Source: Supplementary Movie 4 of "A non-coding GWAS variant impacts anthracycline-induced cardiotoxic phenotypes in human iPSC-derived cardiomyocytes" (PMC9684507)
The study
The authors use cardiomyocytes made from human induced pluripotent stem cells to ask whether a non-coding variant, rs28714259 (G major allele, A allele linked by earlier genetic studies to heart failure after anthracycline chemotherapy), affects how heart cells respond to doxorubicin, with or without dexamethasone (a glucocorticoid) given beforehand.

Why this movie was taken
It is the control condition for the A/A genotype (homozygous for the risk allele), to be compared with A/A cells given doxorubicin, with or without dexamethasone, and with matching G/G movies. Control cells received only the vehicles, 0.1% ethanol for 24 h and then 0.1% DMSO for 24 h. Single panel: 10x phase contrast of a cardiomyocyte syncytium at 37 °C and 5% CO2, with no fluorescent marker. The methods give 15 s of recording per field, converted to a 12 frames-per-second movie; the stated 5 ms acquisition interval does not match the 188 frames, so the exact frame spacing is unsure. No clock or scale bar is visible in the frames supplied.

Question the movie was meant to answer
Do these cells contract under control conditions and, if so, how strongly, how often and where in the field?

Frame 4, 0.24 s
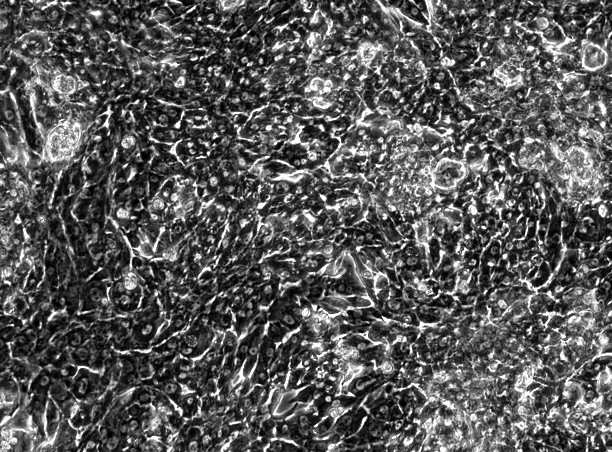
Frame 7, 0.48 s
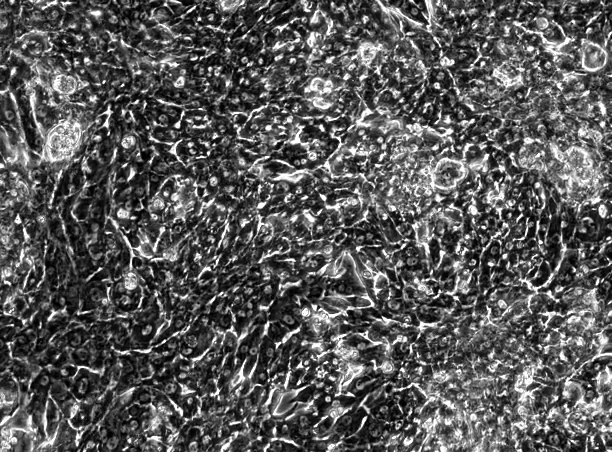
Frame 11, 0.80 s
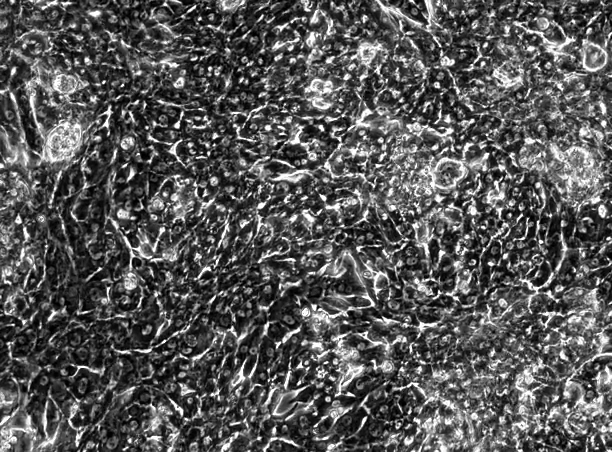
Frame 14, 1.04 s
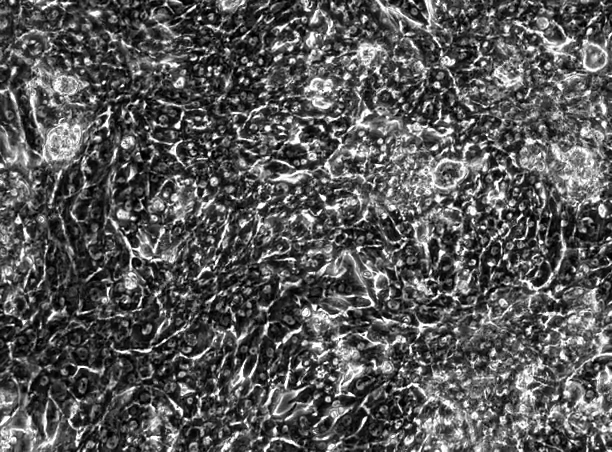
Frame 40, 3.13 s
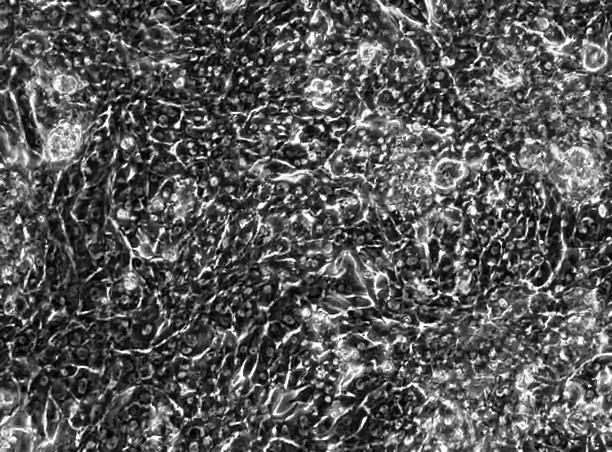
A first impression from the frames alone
Each beat has an early pull that gives way and a later sustained shortening in other areas. The two clusters are drawn together at onset and give up most of that approach within one to three frames, while the lower granular area and the upper central layer go on to a held displacement. My measurements recorded this in the first and last beats and in those between. A single uniform excitation with uniform cells would give one waveform everywhere. Inference: strong, early-activated or briefly active cells shorten first and are then stretched back by neighbours reaching full tension. Dark strap-like cells lie beside the clusters and could be the early contractile bundle. Different action potential durations (for example atrial-like or nodal-like cells beside ventricular-like ones) are another possible cause. Internal stretching of this kind would waste work and could hide strong cells in a field average.

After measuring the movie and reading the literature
Some heart-cell patches shorten early, then give way
In all 15 beats of this sheet of human heart cells, a few small patches shorten within about a tenth of a second and then lengthen again while other patches stay contracted, a kind of uneven contraction already described for such cells grown on hard surfaces.

The cause cannot be settled from this movie: there is no force, calcium or voltage record and no soft-substrate comparison. What is seen is clear.

The first reader saw two rounded clusters pulled together at each beat and quickly let go while other tissue stayed contracted. In 15 of 15 beats the tissue between the clusters gives up more than half of its early shortening, while two held patches end deeper than they began. The clusters approach by 2.45-2.8 px, then settle at about 0.85 px. Raw-pixel template matching gives the same curve (r = 0.996), the flow method recovers a known shift, and field-median motion never exceeds 0.14 px.

The clusters are not special. Three other patches do the same in 15 of 15 beats, and patches chosen on half the beats reappear in the other half, 6 of 6. Two details were wrong: the upper central layer reverses its sideways motion, and the dark straps hardly strain. Behaviour is a continuum rather than two classes.

All five other movies show such patches, 29 of 29 reappearing in held-out beats. The pattern is therefore not specific to genotype or drug; equally, no movie serves as a negative control.

The best reading, about 65%, is a mechanical contest: fast patches shorten first and are drawn out when slower or longer-lasting neighbours hold tension. The strongest support is one patch that is longer than at rest during the plateau in 15 of 15 beats. The main evidence against a general form of this claim is that only 1 of 6 transient patches here does so, and the cluster gap never does. Brief intrinsic twitches with elastic recoil would suit the rest. A wave is less likely, since distant early patches agree within about a quarter of a frame, but held patches do start about half a frame later, and fast conduction cannot be excluded.

The source paper does not report this. Its Fig. 3 gives peak height, beat rate and single field-level traces; the text, Supplementary Information and Reporting Summary passages add nothing regional. The phenomenon is already published: PMC9299844 describes regionally different, multiphasic contraction of these monolayers on rigid surfaces and models re-stretch by neighbours. What remains is its presence in these six movies and, by inference, a caution that one field amplitude merges shortening with lengthening tissue. A weaker match between early and late patterns after doxorubicin is only a hint from one field per condition.

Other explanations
1. Intrinsically brief twitches (cell type, shorter calcium transient or action potential) with elastic recoil: about 20% as the main cause. For: most patches do not pass rest length; different waveforms are stable over beats. Against: past-rest stretch at (180,270) in 15/15 beats; identical action potentials in the published analogue, a different preparation. May coexist with a contest.
2. Activation delay: about 10%. For: held patches reach 20% strain about 0.5-0.7 frame later than early ones, with non-overlapping bootstrap intervals (0.35 to 0.65 against -0.4 to 0.05), and the cluster gap is slightly the latest of the four early patches. Against: the four early patches, up to about 520 px apart, agree within about 0.1 frame in median half-time, with intervals spanning -0.05 to 0.3 frame, and are interspersed with late ones. Resolution is about 0.25 frame (20 ms), so a fast conduction wave is not excluded; slow rise and late start cannot be separated cleanly.
3. Focus, stage motion or compression: under 5%. Against: clusters move in opposite directions; two trackers agree; field-median shift is at most 0.14 px in all 188 frames. For: sharpness changes with compression, and height change of rounded clusters could add some apparent motion.

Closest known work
PMC9299844 (opened) is nearest: hiPSC-CM monolayers on glass or plastic show multiphasic contraction differing between regions despite identical action potentials, absent in single cells, detached sheets and soft hydrogels; its model has cells shorten, then be stretched as adjacent forces grow. Same: cells, phenomenon, proposed mechanism. Differs: here signed strain maps folded over beats at about 12 fps in a genotype/drug study, without voltage. Left as new: only that these particular movies show it.
PMC7511828 (opened, passages): contraction in hiPSC-CM sheets starts at multiple sites, and central tissue may be passively stretched. Differs: edge/centre organisation; no early give-way patches in the passages read.
PMC10716988 (not opened, abstract): early shortening then systolic rebound stretch in dyssynchronous ventricles; similar shape, different scale and cause.

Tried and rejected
Dark straps as the early bundle: rejected. Clusters as a unique site: rejected. Whole-frame motion: rejected. General stretching past rest: not supported, 1 of 6 patches here. My earlier figure of 0.1-frame simultaneity was too tight; bootstrap gives about 0.25 frame. A rule that all early shortening gives way: rejected; among 574 overlapping pairs 56 px apart with over 0.8 px early shortening, the median keeps 30% (5-95%: -51% to 98%), so behaviour is a continuum. skimage dense flow returned no output; a Lucas-Kanade tracker was used instead. The automatic fold scores 14 of the 15 main-movie beats because it misses the first onset.

